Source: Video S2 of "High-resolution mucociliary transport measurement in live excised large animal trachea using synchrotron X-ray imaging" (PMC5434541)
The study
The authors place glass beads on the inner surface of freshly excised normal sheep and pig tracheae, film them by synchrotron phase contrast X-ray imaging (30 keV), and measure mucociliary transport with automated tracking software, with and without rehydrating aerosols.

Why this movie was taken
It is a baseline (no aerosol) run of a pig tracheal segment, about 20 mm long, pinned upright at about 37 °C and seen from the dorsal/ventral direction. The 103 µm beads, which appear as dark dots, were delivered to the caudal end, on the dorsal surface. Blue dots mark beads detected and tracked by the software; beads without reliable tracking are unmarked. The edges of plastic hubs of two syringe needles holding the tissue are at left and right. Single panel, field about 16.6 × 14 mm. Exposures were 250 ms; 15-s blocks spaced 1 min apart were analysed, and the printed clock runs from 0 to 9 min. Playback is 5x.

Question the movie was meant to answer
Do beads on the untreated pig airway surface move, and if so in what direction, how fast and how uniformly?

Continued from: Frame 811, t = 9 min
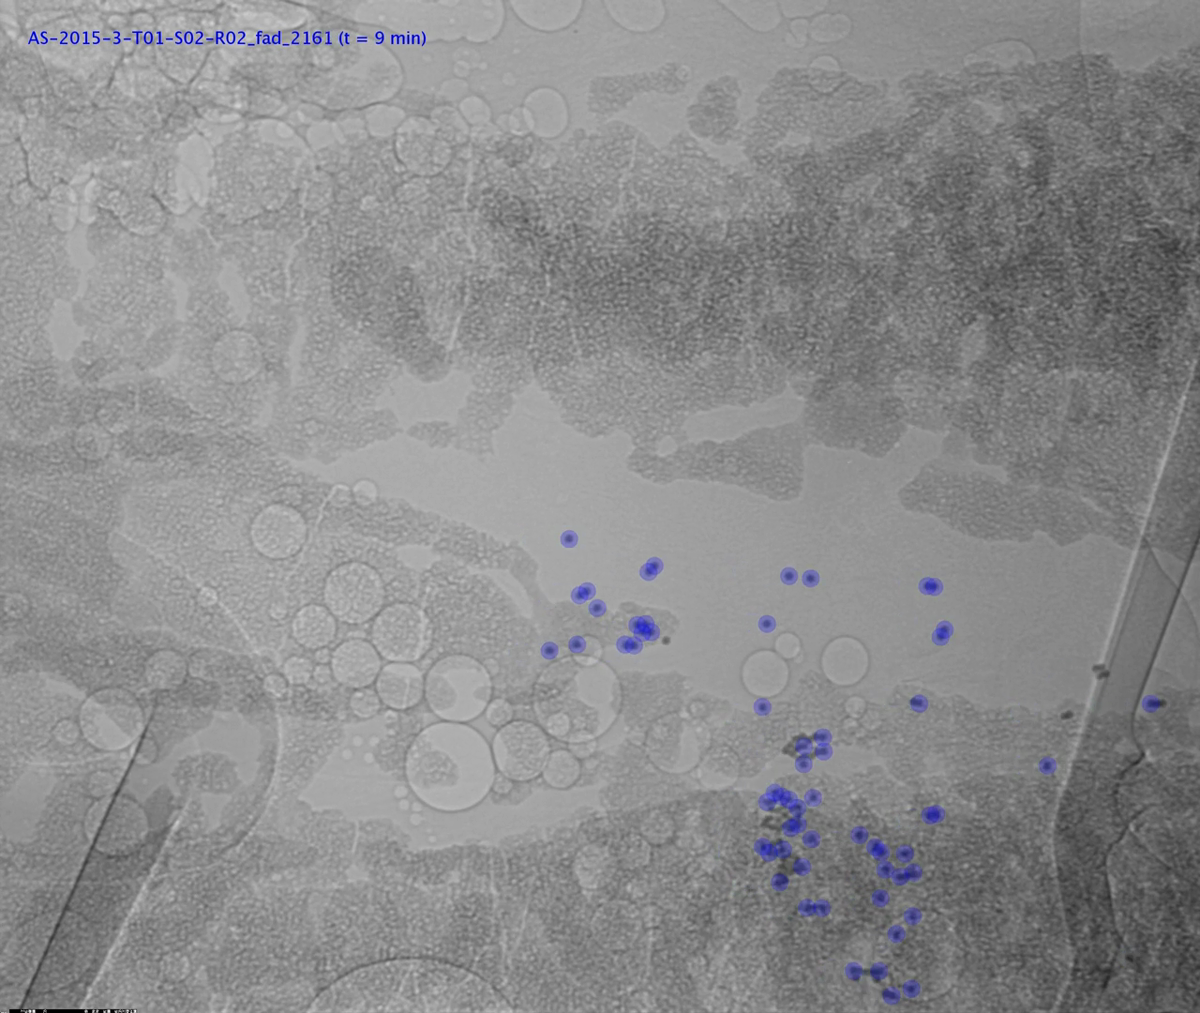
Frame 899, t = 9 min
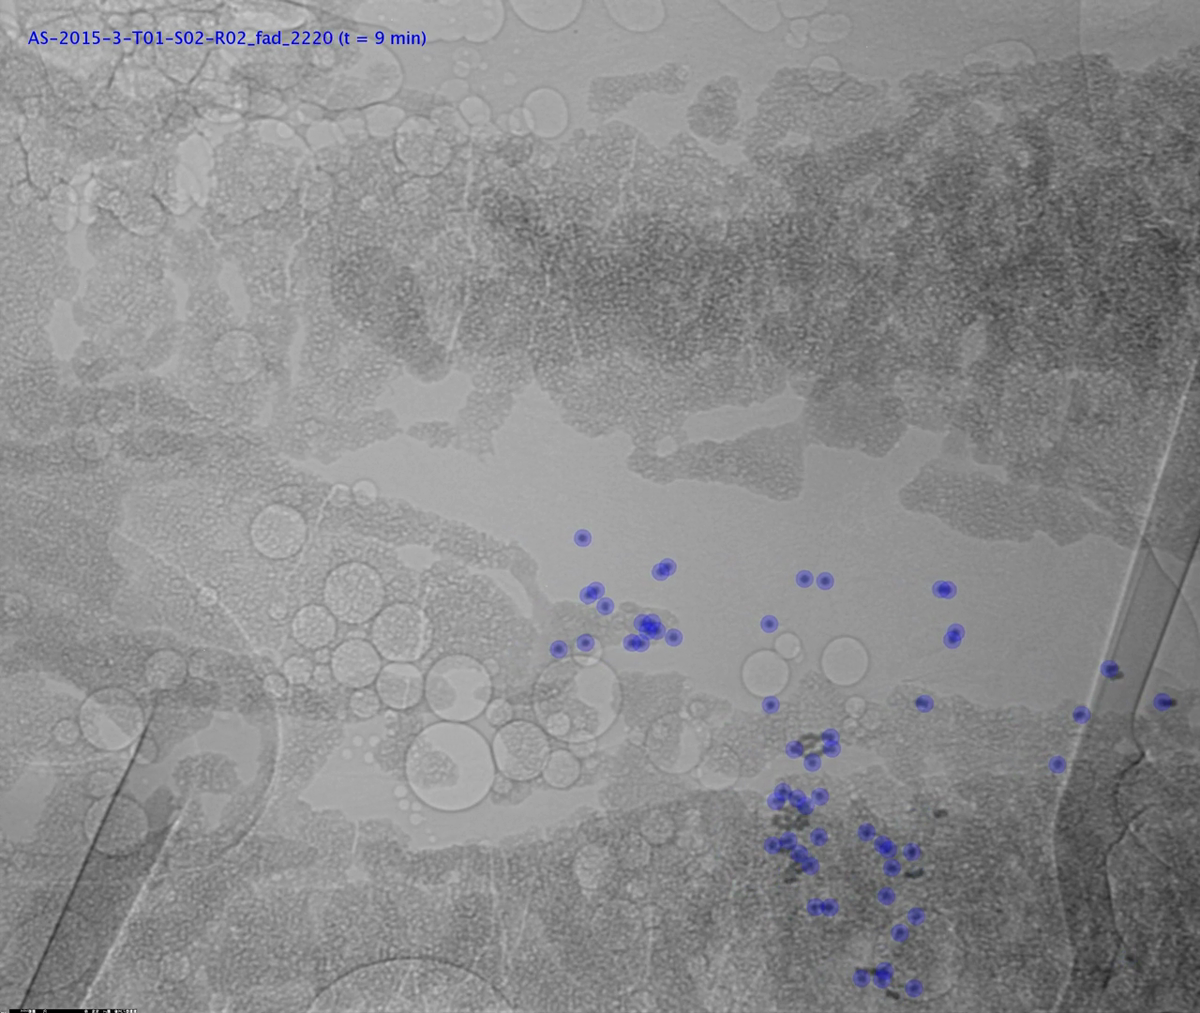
The cilia end the run still carrying mucus the same way, across a speed range from near zero to about 0.9 mm/min. Over about 15 s, the tight cluster over the far hub gains roughly 0.2 mm (0.7-0.8 mm/min), close to its last rate. The two faster beads higher on the wall gain 0.21 mm, while the single they overtook gains only 0.03.

Mucus coupling still recovers locally: the pair that had been overtaken near the hub speeds up from about 0.3 to 0.6-0.7 mm/min, so cilia can still drive faster transport in places. Typical speed among beads followed throughout is nevertheless about 0.44 mm/min, roughly a quarter to a third below its level at 4-6 min, so a mild general decline, from drying or weaker beating, remains possible alongside slower ground. The swarm advances more evenly, its rear gaining about 0.13 mm and its front 0.1-0.12, so packing has nearly stopped, while a few beads at the lower bubble's rim gain under 0.05 mm.

Excised, untreated epithelium therefore kept a shared direction for nine minutes, while local coupling, adhesion or ciliary drive probably set each bead's speed.

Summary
Ciliated cells propel the mucus above them, and the mucus carries beads far larger than any cilium. Warm, excised pig trachea kept doing this for nine minutes without blood flow or central nerve input. At the start a lone bead moved at about 4 mm/min and an isolated pair at about 3, yet half the tracked beads made under 0.3 and over a quarter were nearly stationary. The two fast groups slowed to about 2.1 mm/min and had left the field by 3 min, probably exported. Meanwhile most of the load sped up: typical speed roughly doubled to about 0.6 mm/min by 3-4 min and few stalled beads remained. From 4 to 7 min a mid-segment belt held about 1 mm/min, carrying its tight cluster and neighbours together. The swarm's rear ran at about 0.9 mm/min behind a slower front, so the load compacted. From 7 min most beads slowed modestly, to about 0.44 mm/min by 9 min, though a few held or sped up. That is not ciliary failure, but mild drying, weaker beating or slower ground all fit. Anchored beads beside moving ones point to local adhesion, mucus coupling or ciliary drive as probable controls of speed.

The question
Yes, beads move on the untreated surface, and the movie shows this clearly. They share one direction, away from the delivery side toward the opposite hub, presumably cranially, with small local tilts. Speeds run from near zero to about 4 mm/min, with many beads at 0.3-1.1. Transport is therefore uniform in direction but not in speed, and its typical speed rises and then falls within nine minutes. The 0 and 2 min frames show the fast pioneers and the stalled load; the 5, 7 and 9 min frames show the belt and the compacting swarm. The causes are answered only partly: cilia and mucus are unresolved, both walls overlap, and this is one segment without a ciliary-arrest control.

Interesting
1. The load starts slowly. Most beads sped up over the first 3-4 min, even where the earlier beads on the same ground had crept. Tracked beads in the authors' sheep baseline and pig carina movies also sped up over the first five minutes or more. In newborn-pig explants, 102 µm particles wait about a minute until mucus strands capture them (PMC13345036, preprint). Capture by mucus is a guess; recovery from delivery is an alternative. Image labelled mucus and ciliary beat from the moment of delivery.

2. The swarm shortens along the airway from nearly 6 mm to about 0.7 mm but only from about 1.8 to 1.2 mm across it, ending as transverse bands. Mucus bundles in piglet trachea move intermittently at about 0.3 mm/min and gather together (PMC5596833), so they might gather the beads. The compaction is certain, the bundles a guess. Label mucus fluorescently, or disrupt bundles with a reducing agent.

3. Two lower beads that moved about 0.5 mm/min or more at 2 min stop at the upper and lower rim of one round outline, about 1.3 mm across, one by 3 min and the other by 7. The outline is faint but present from 0 min, and more beads slow on its upstream side by 9 min. A trapped bubble probably obstructs clearance there. Fairly sure; other bubbles are crossed freely, so depth matters. Use stereo X-ray imaging, then remove the bubble.

4. An upstream bead moves only about 0.45 mm in five minutes, then about 1.4 mm between 7 and 9 min as companions advance beside it. Arriving mucus may free stuck particles. Moderately sure, since its identity is matched across gaps. Track it continuously while imaging mucus and ciliary beat.

